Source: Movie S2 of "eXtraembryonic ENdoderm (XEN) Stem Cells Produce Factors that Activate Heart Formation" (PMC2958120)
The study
The authors grow mouse embryonic stem cells as embryoid bodies (EBs, three-dimensional aggregates that differentiate in culture). They add medium conditioned by one of three extraembryonic endoderm-type cell lines (END2, PYS2 or XEN) during set time windows and test what this does to heart muscle cell formation.

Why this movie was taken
It is an example of a treated culture; another movie shows untreated EBs at day 10. The cells are CGR8 mouse ES cells carrying GFP under the MHCα (alpha myosin heavy chain) promoter, a reporter of cardiomyocytes, shown in green. EBs were started as hanging drops of 300 cells, received XEN-conditioned medium on days 4-6, and were filmed on day 10. EBs in the study were scored daily for GFP and for contraction. Single fluorescence view, one panel; unlabelled cells are not visible. No clock or scale bar is seen in the frames supplied; frame interval, duration and magnification are not stated.

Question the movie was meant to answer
Where is the reporter expressed in a treated EB, and do the GFP-positive areas contract, and if so, where and how regularly?

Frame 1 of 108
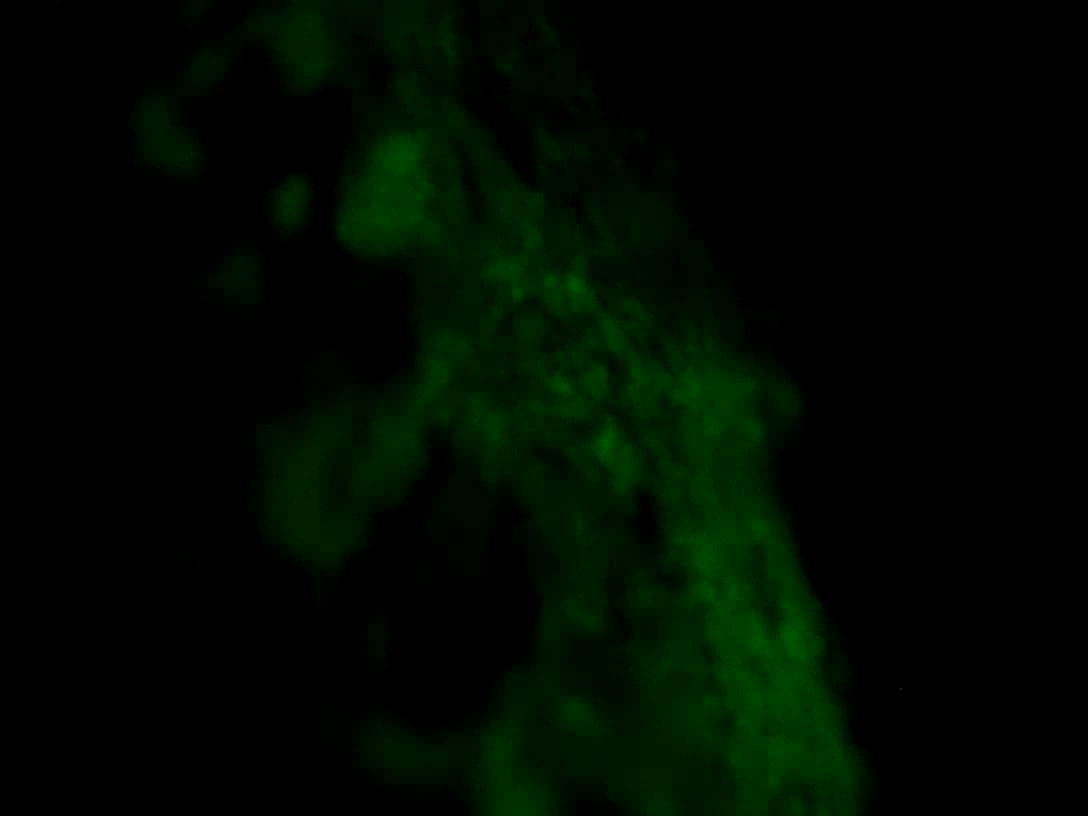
By day 10 this embryoid body has produced a large population of cells committed to the heart muscle lineage, since they have switched on the MHCα promoter that drives GFP. The reporter-positive cells form a broad, connected tract along one flank of the labelled tissue, joined to a mesh in which small bright patches, perhaps single cells or small groups, can be made out. Rounded clusters lie beside it, some apparently separate. The dark gaps may hold non-cardiac cells or no tissue at all, because unlabelled cells are invisible here. Uneven brightness could reflect promoter activity, but also tissue thickness and focus.

In ES-derived cardiomyocytes generally, spontaneously depolarising cells trigger calcium release, myosin pulls on actin in the sarcomeres, and gap junctions spread excitation to neighbours. The connected tract could therefore beat as a unit, while detached clusters might keep their own rhythm or be dragged passively. GFP reports cardiac identity rather than calcium, so a beat should appear as tissue shortening and recoil, not as a true rise in expression.

XEN-conditioned medium was given on days 4-6, probably while mesoderm was being steered toward cardiac fate. The movie now tests whether these cells contract; one still frame cannot show that, nor that XEN factors caused this abundance.

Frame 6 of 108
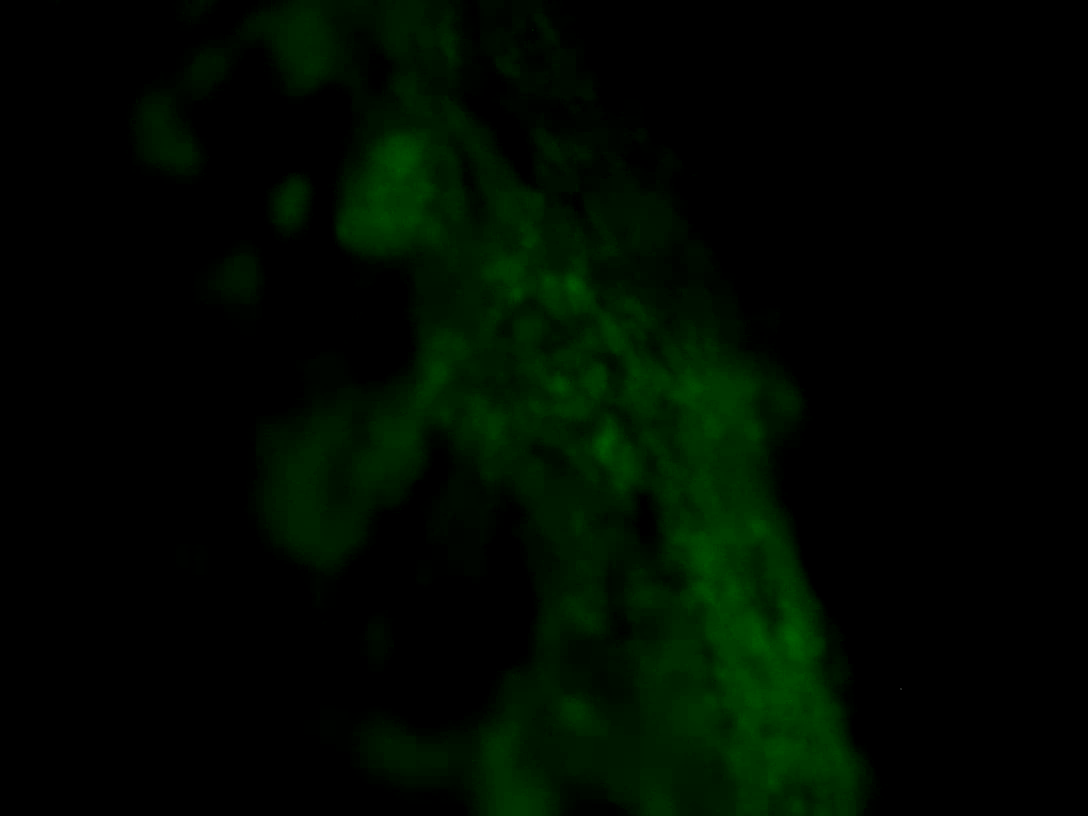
The reporter-positive tissue stays mechanically quiet over this interval: the tract along the flank, the mesh beside it and the rounded clusters hold their shapes and spacing, with no shortening or recoil that stands out. If these cardiomyocytes beat, this would fit the rest between beats, when calcium has been pumped back into stores, cross-bridges have let go and pacemaker-like cells are drifting toward threshold. That is a guess, because cells that carry MHCα-GFP but lack mature sarcomeres or pacemaking would look just as still, and with no stated frame interval the pause cannot be turned into a rate.

The stillness does provide a resting reference: because the detached clusters and the connected tract are all steady, any later displacement can be traced to where it starts and to whether the clusters move with the tract.

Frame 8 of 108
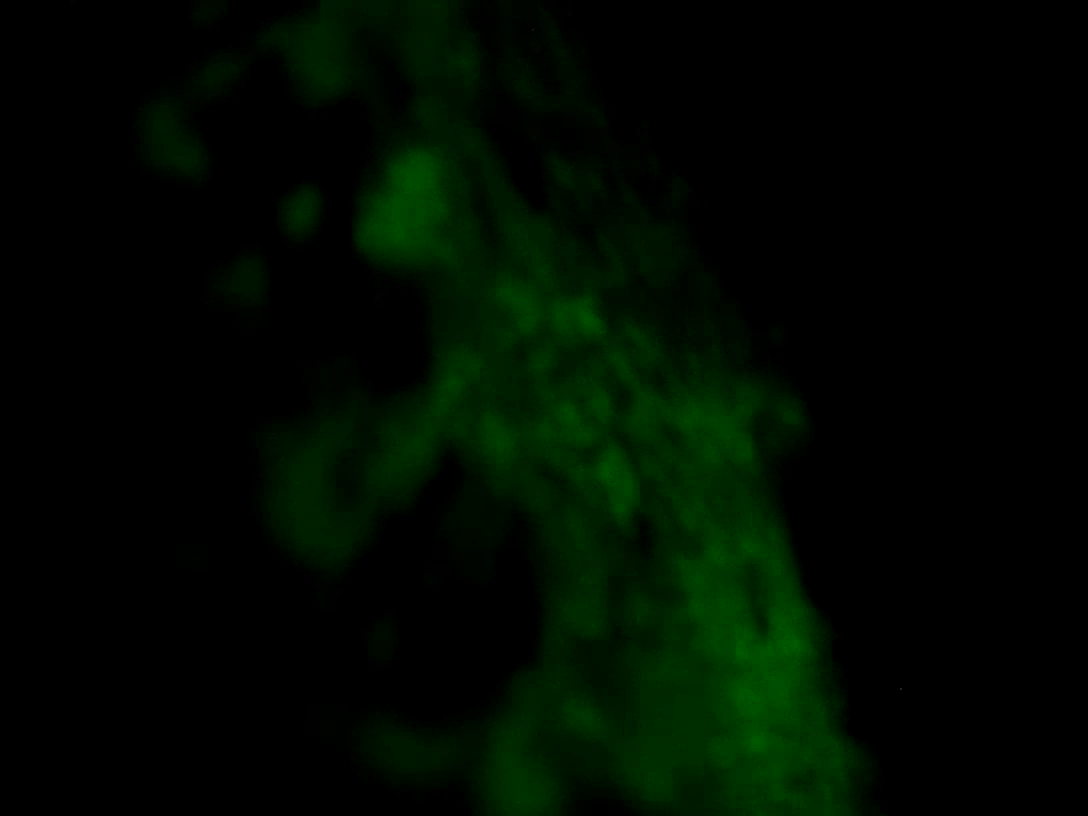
The cardiomyocyte tissue now contracts, ending the quiet phase. Mesh cells slide down the tract by about a cell patch's width, the large bright cluster follows less far, and the lower flank is pulled inward and up to meet them, carrying the slit inward at first. This convergence argues against whole-body drift. It fits active shortening centred in the flank around the slit and in the lower mesh, where the opposing movements meet, probably as calcium release lets myosin pull on actin. The gap between the large cluster and the upper mesh does not close, so the cluster is probably towed.

Mesh and cluster displacement builds over both frame steps. The lower flank is already fully displaced after the first and then holds, while the slit starts to be carried down the tract with the mesh. Both regions have moved by the first step, as expected if gap junctions spread excitation quickly, though the sampling cannot reveal an initiating site. The small clusters move less but in the same inward direction, so they are probably pulled through unlabelled tissue. The mesh also blurs, suggesting motion or a shift in depth; the accompanying brightness changes need not mean altered GFP expression.

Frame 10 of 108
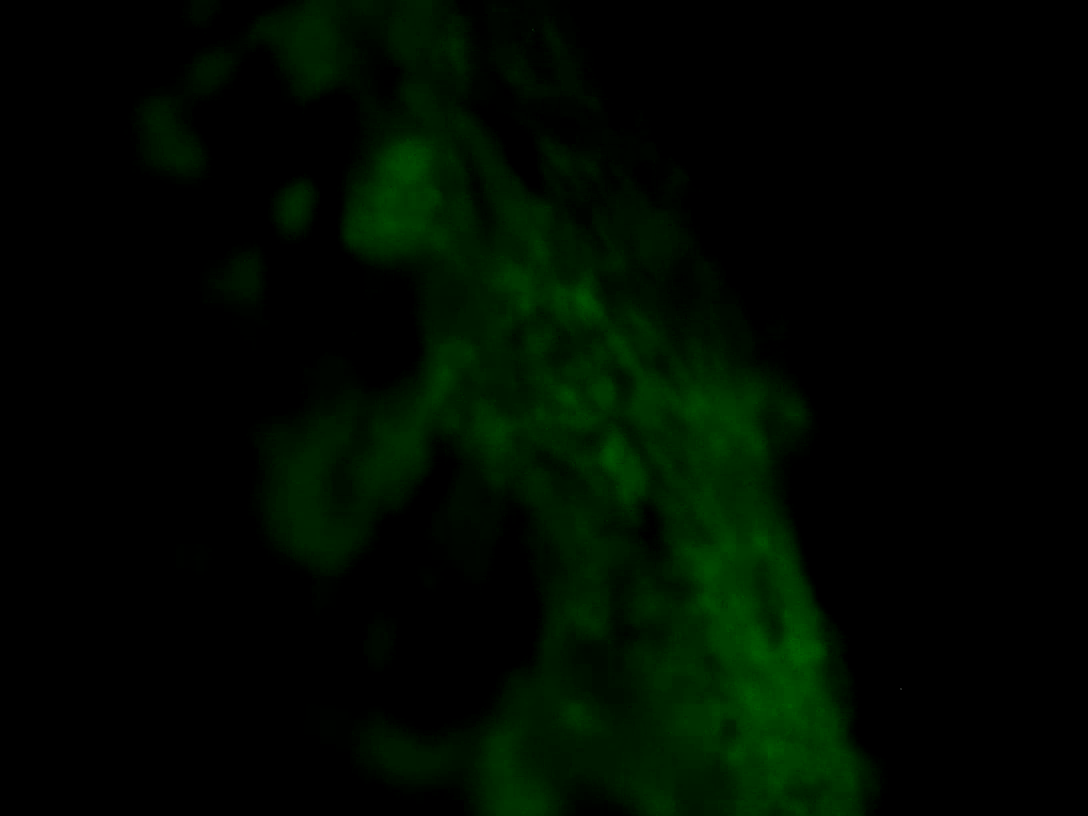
The cardiomyocyte tissue is now relaxing, so the shortening seen before was one half of a beat cycle rather than a lasting deformation. The large bright cluster moves back away from the mesh, the mesh cells slide back along the tract, and the slit in the flank shifts outward the opposite way. This spreading apart mirrors the earlier convergence. Recoil starts in the first frame step and is clearly larger in the mesh in the second, so peak shortening lay near frame 8.

Underneath, calcium is probably being pumped back into the sarcoplasmic reticulum and out of the cells, letting cross-bridges detach while stretched matrix and neighbouring tissue pull the cells back to length. The small separate clusters drift outward with smaller excursions, again fitting passive towing. The outer part of the ring-like lobe barely moves although its arm does, so it may be anchored. Mesh and lower tract also resolve more crisply, probably because the tissue slows or returns toward focus.

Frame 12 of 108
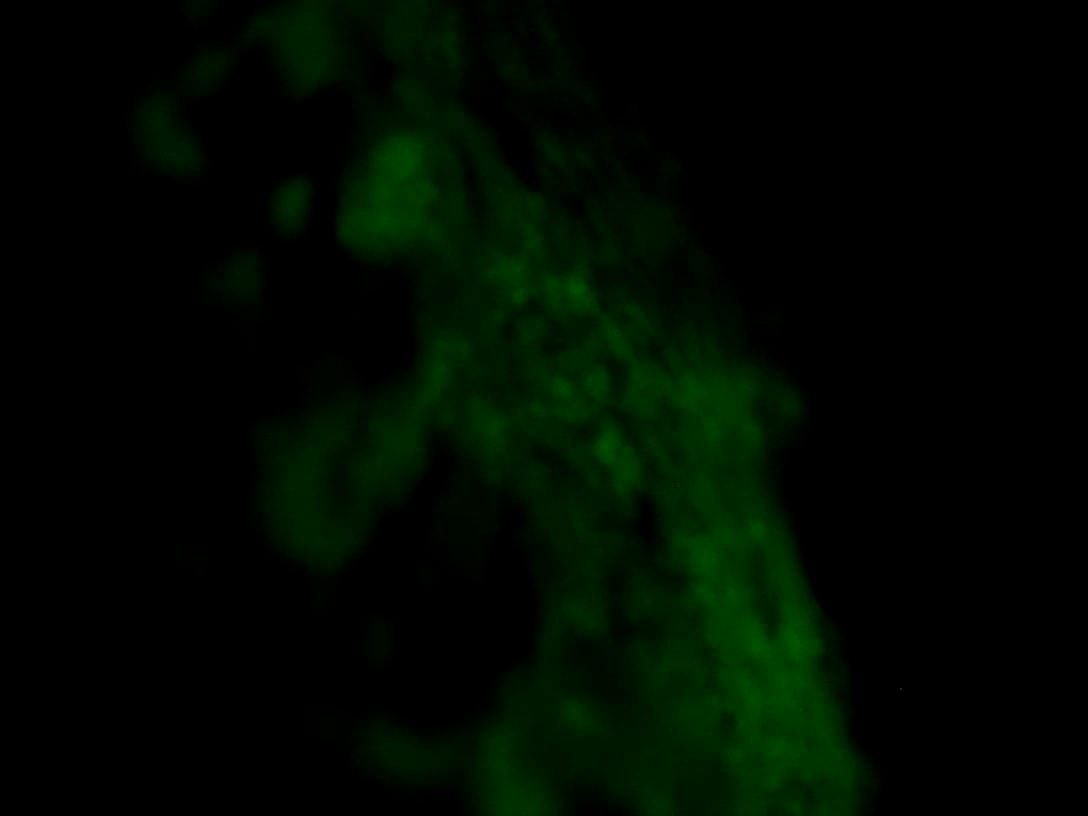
The cardiomyocyte tissue keeps lengthening but is now slowing, as expected late in relaxation. Mesh cells slide further along the tract toward the large cluster, with most of the travel in the first frame step and much less in the second, while that cluster moves a little further outward. A decelerating return suggests that active tension has largely gone and that stored elastic strain is now pulling against viscous drag from cells and matrix. Calcium is probably near its resting level, though this reporter cannot show that.

The upper flank now travels with the mesh, and the slit, instead of moving the opposite way, follows them roughly two-thirds as far. Tissue near the lower end barely shifts. Displacement therefore fades down the tract, which fits re-extension from a more firmly held lower region, although some whole-body settling could add to it. The small separate clusters creep outward, again without a rhythm of their own. No second contraction has begun, so regularity remains untested.

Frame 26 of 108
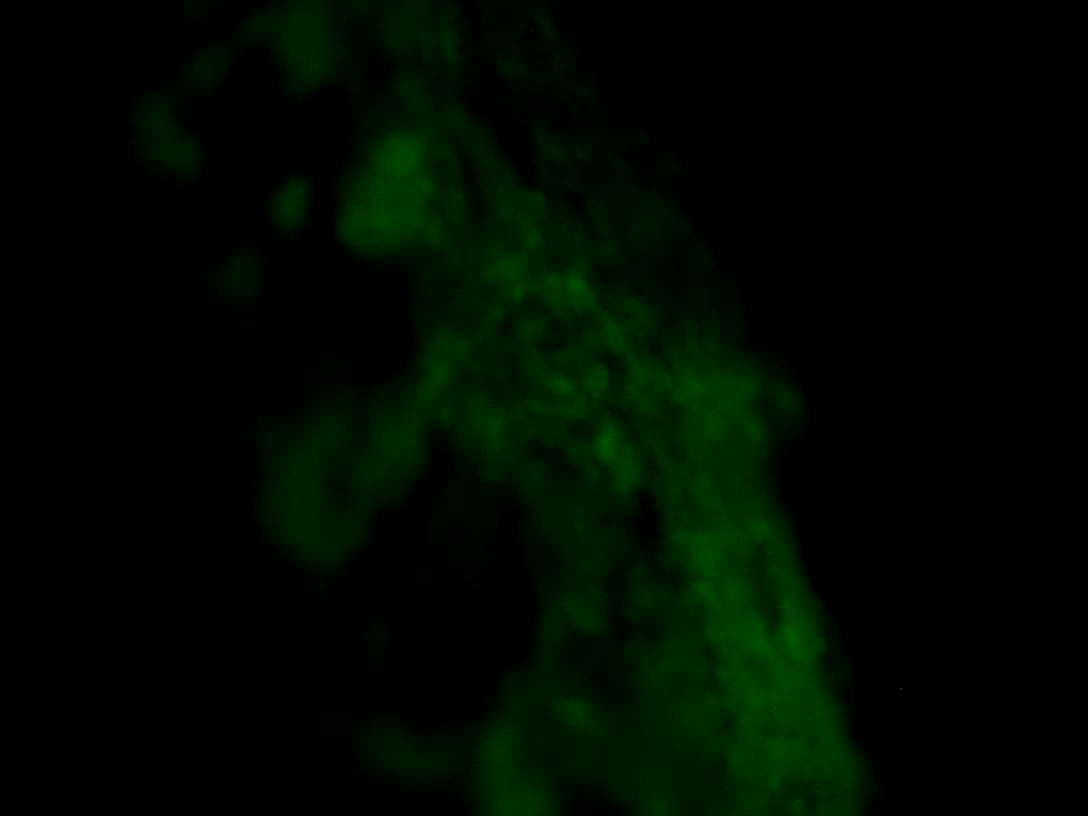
The cardiomyocyte tissue has settled into the rest between beats. After a last slight creep of the mesh toward the large cluster, the tract, mesh and ring-like lobe hold their spacing through frame 26, with no shortening or recoil. The slow return has therefore reached a mechanical balance, probably with few cross-bridges attached, calcium low and passive tissue stiffness setting the length.

The pause is informative because the earlier shortening and return took about six frames: another beat of that size and duration should have shown. With onset just after frame 6 and none since, the beat-to-beat interval is at least about 19 frames, so the tissue spends most of each cycle relaxed. Pacemaker-like cells may be depolarising slowly toward threshold, or an excitation may have failed to spread; MHCα-GFP cannot distinguish these.

The small separate clusters are also still, which further supports towing over independent beating. Regularity still awaits a second contraction.

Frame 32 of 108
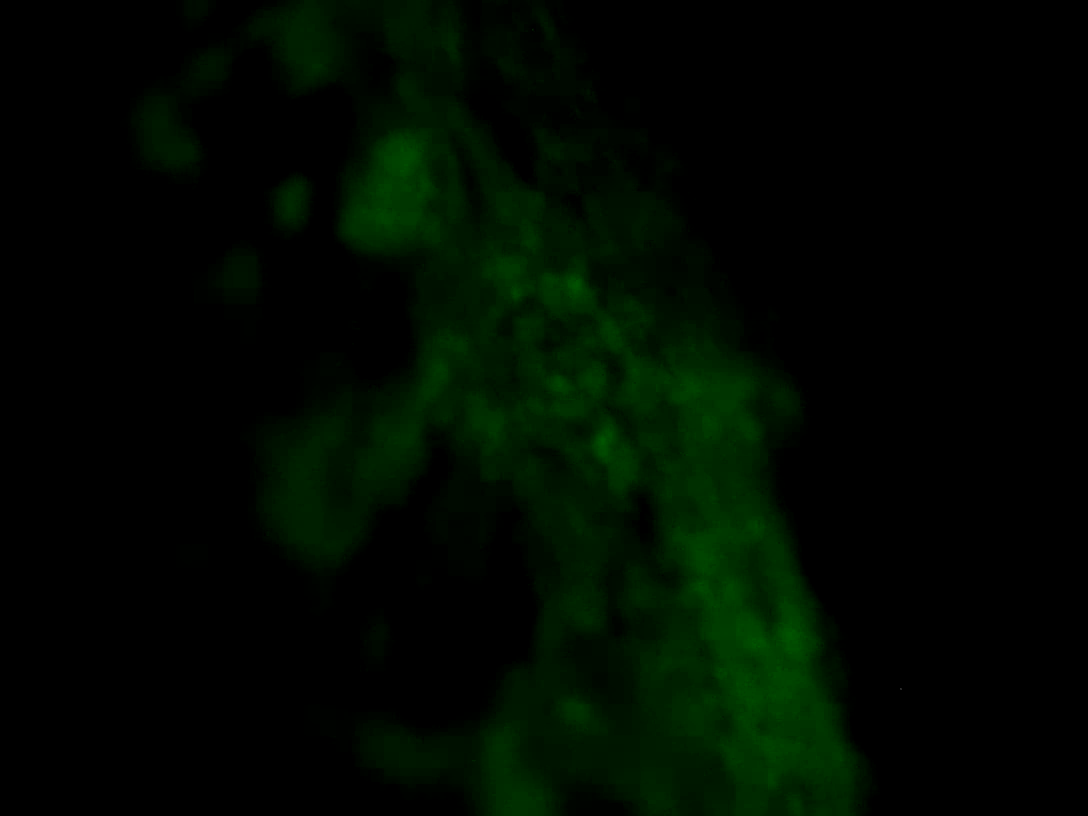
The cardiomyocyte tissue rests through frame 31, then probably begins a second contraction in the last frame step. The flank tract around the slit shifts slightly inward and loses some sharpness, while the large bright cluster edges toward the mesh from the other side. The mesh between them scarcely shifts or blurs yet. The movements are small, but opposing displacement of flank and cluster resembles the first beat's start and is hard to explain by drift alone. A focus change remains possible until the shortening grows.

If this is a beat, the rest was a true diastole: pacemaker-like cells probably reached threshold again, and calcium release is now re-engaging cross-bridges. A nearly still mesh between two inward-moving neighbours fits opposing pulls that still balance there, or activation that has not reached it; sampling this coarse cannot show an origin. The small separate clusters barely move, consistent with little towing so far.

Onset just after frame 6 and again near frame 32 would give a cycle of about 25 frames. One interval cannot establish regularity; a third beat near frame 57 would support it.

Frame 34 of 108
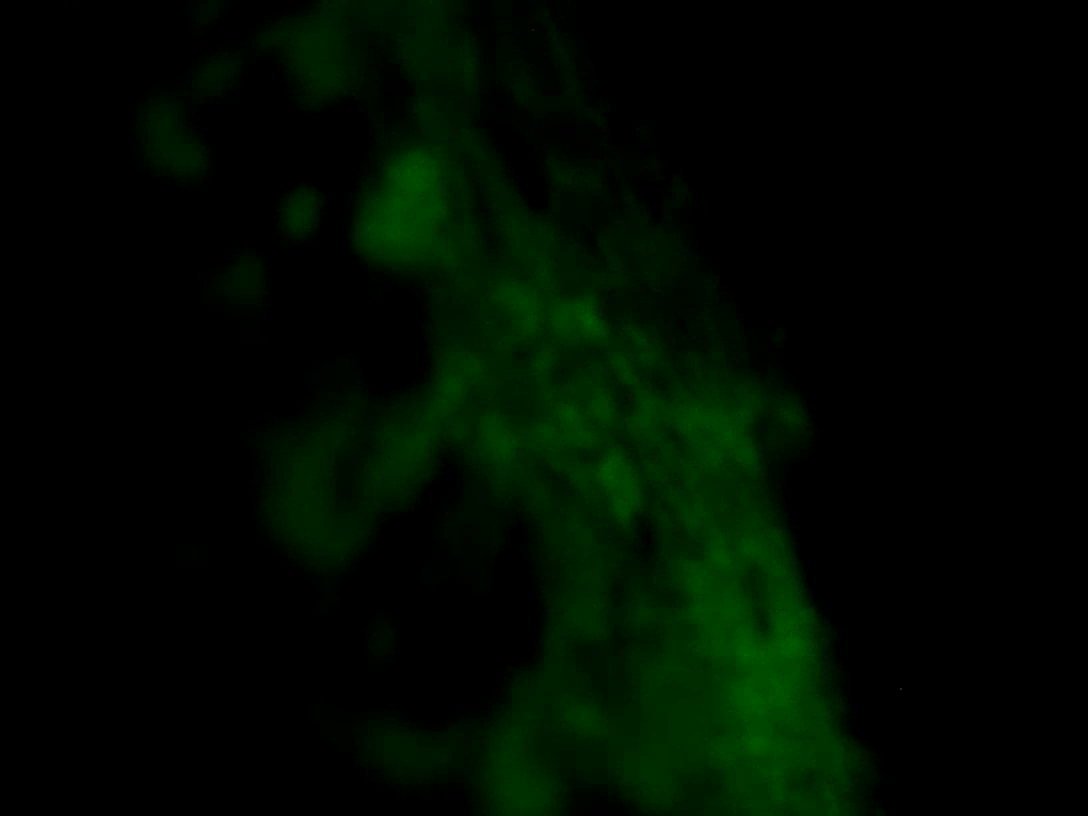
The cardiomyocyte tissue has fired a second contraction, confirming the tentative onset at frame 32. Mesh cells and the upper flank slide down the tract by about a cell patch's width, while the large bright cluster follows less far toward the mesh. As in the first beat, the slit moves inward against the mesh at first. Convergence again argues for active shortening, presumably from renewed calcium release.

Most travel comes in the first frame step; the second is smaller and the mesh resolves more sharply again, so the shortening is slowing, probably as cross-bridge force meets elastic load and calcium begins to fall. The slit seems to turn back in the second step while the mesh still advances, perhaps because the lower flank yields first.

The small separate clusters shift inward less, and the outer lobe stays nearly fixed, repeating the pattern of towing and anchorage. Contraction near frames 8 and 34 gives a cycle of about 26 frames, but one interval cannot prove regularity.

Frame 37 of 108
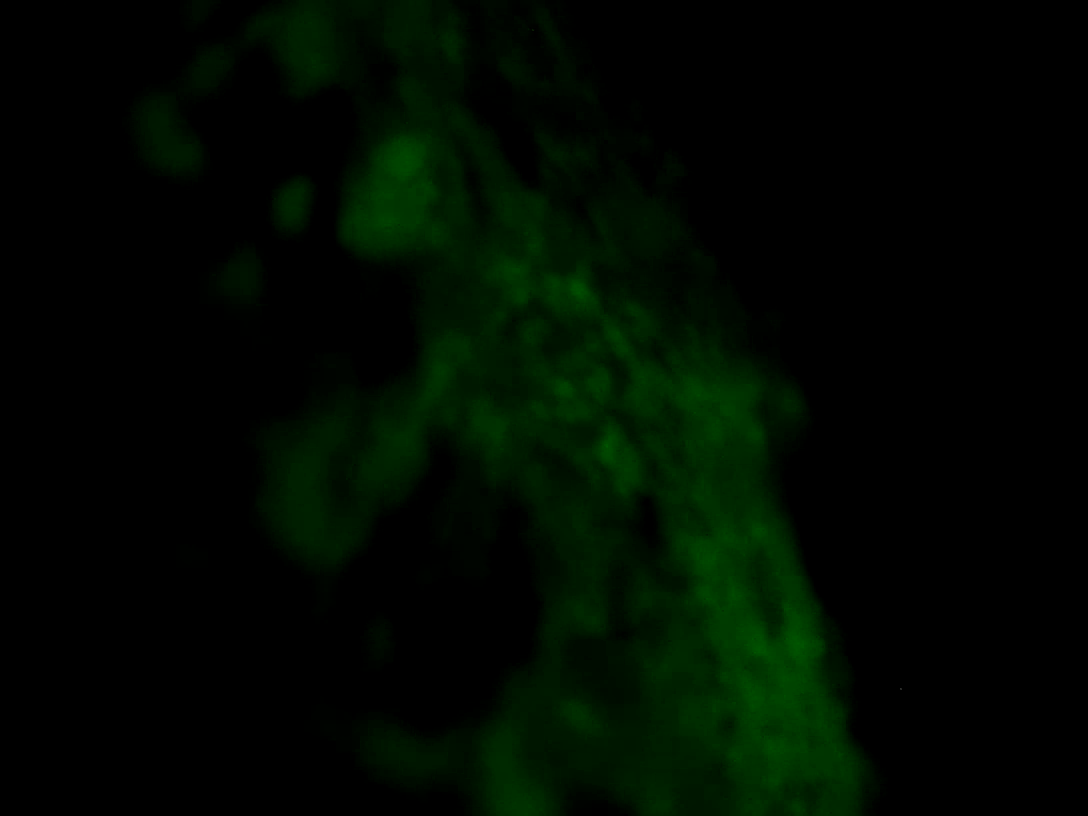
The cardiomyocyte tissue relaxes from its second contraction, so this too is a full, reversible beat. The large bright cluster moves away from the mesh, and mesh cells slide back up the tract, fastest around the middle step and less in the last. The slit first shifts outward, away from the mesh, then turns and follows the mesh back up the tract in the last step. Slowing suggests cross-bridges are detaching as calcium is cleared, leaving elastic recoil to work against viscous drag, though calcium itself is not reported here.

The sequence closely repeats the first relaxation, including the slit's late change of direction. The same region therefore probably contracts and the same attachments pull it back each time, as expected of a coupled sheet with a stable activation pattern. The slit's continued outward travel supports the idea that the lower flank yields early. The small separate clusters again drift outward less, and the outer lobe hardly moves, fitting towing and anchorage. Recoil after peaks near frames 8 and 34 keeps the cycle near 26 frames, but a third beat must test regularity.

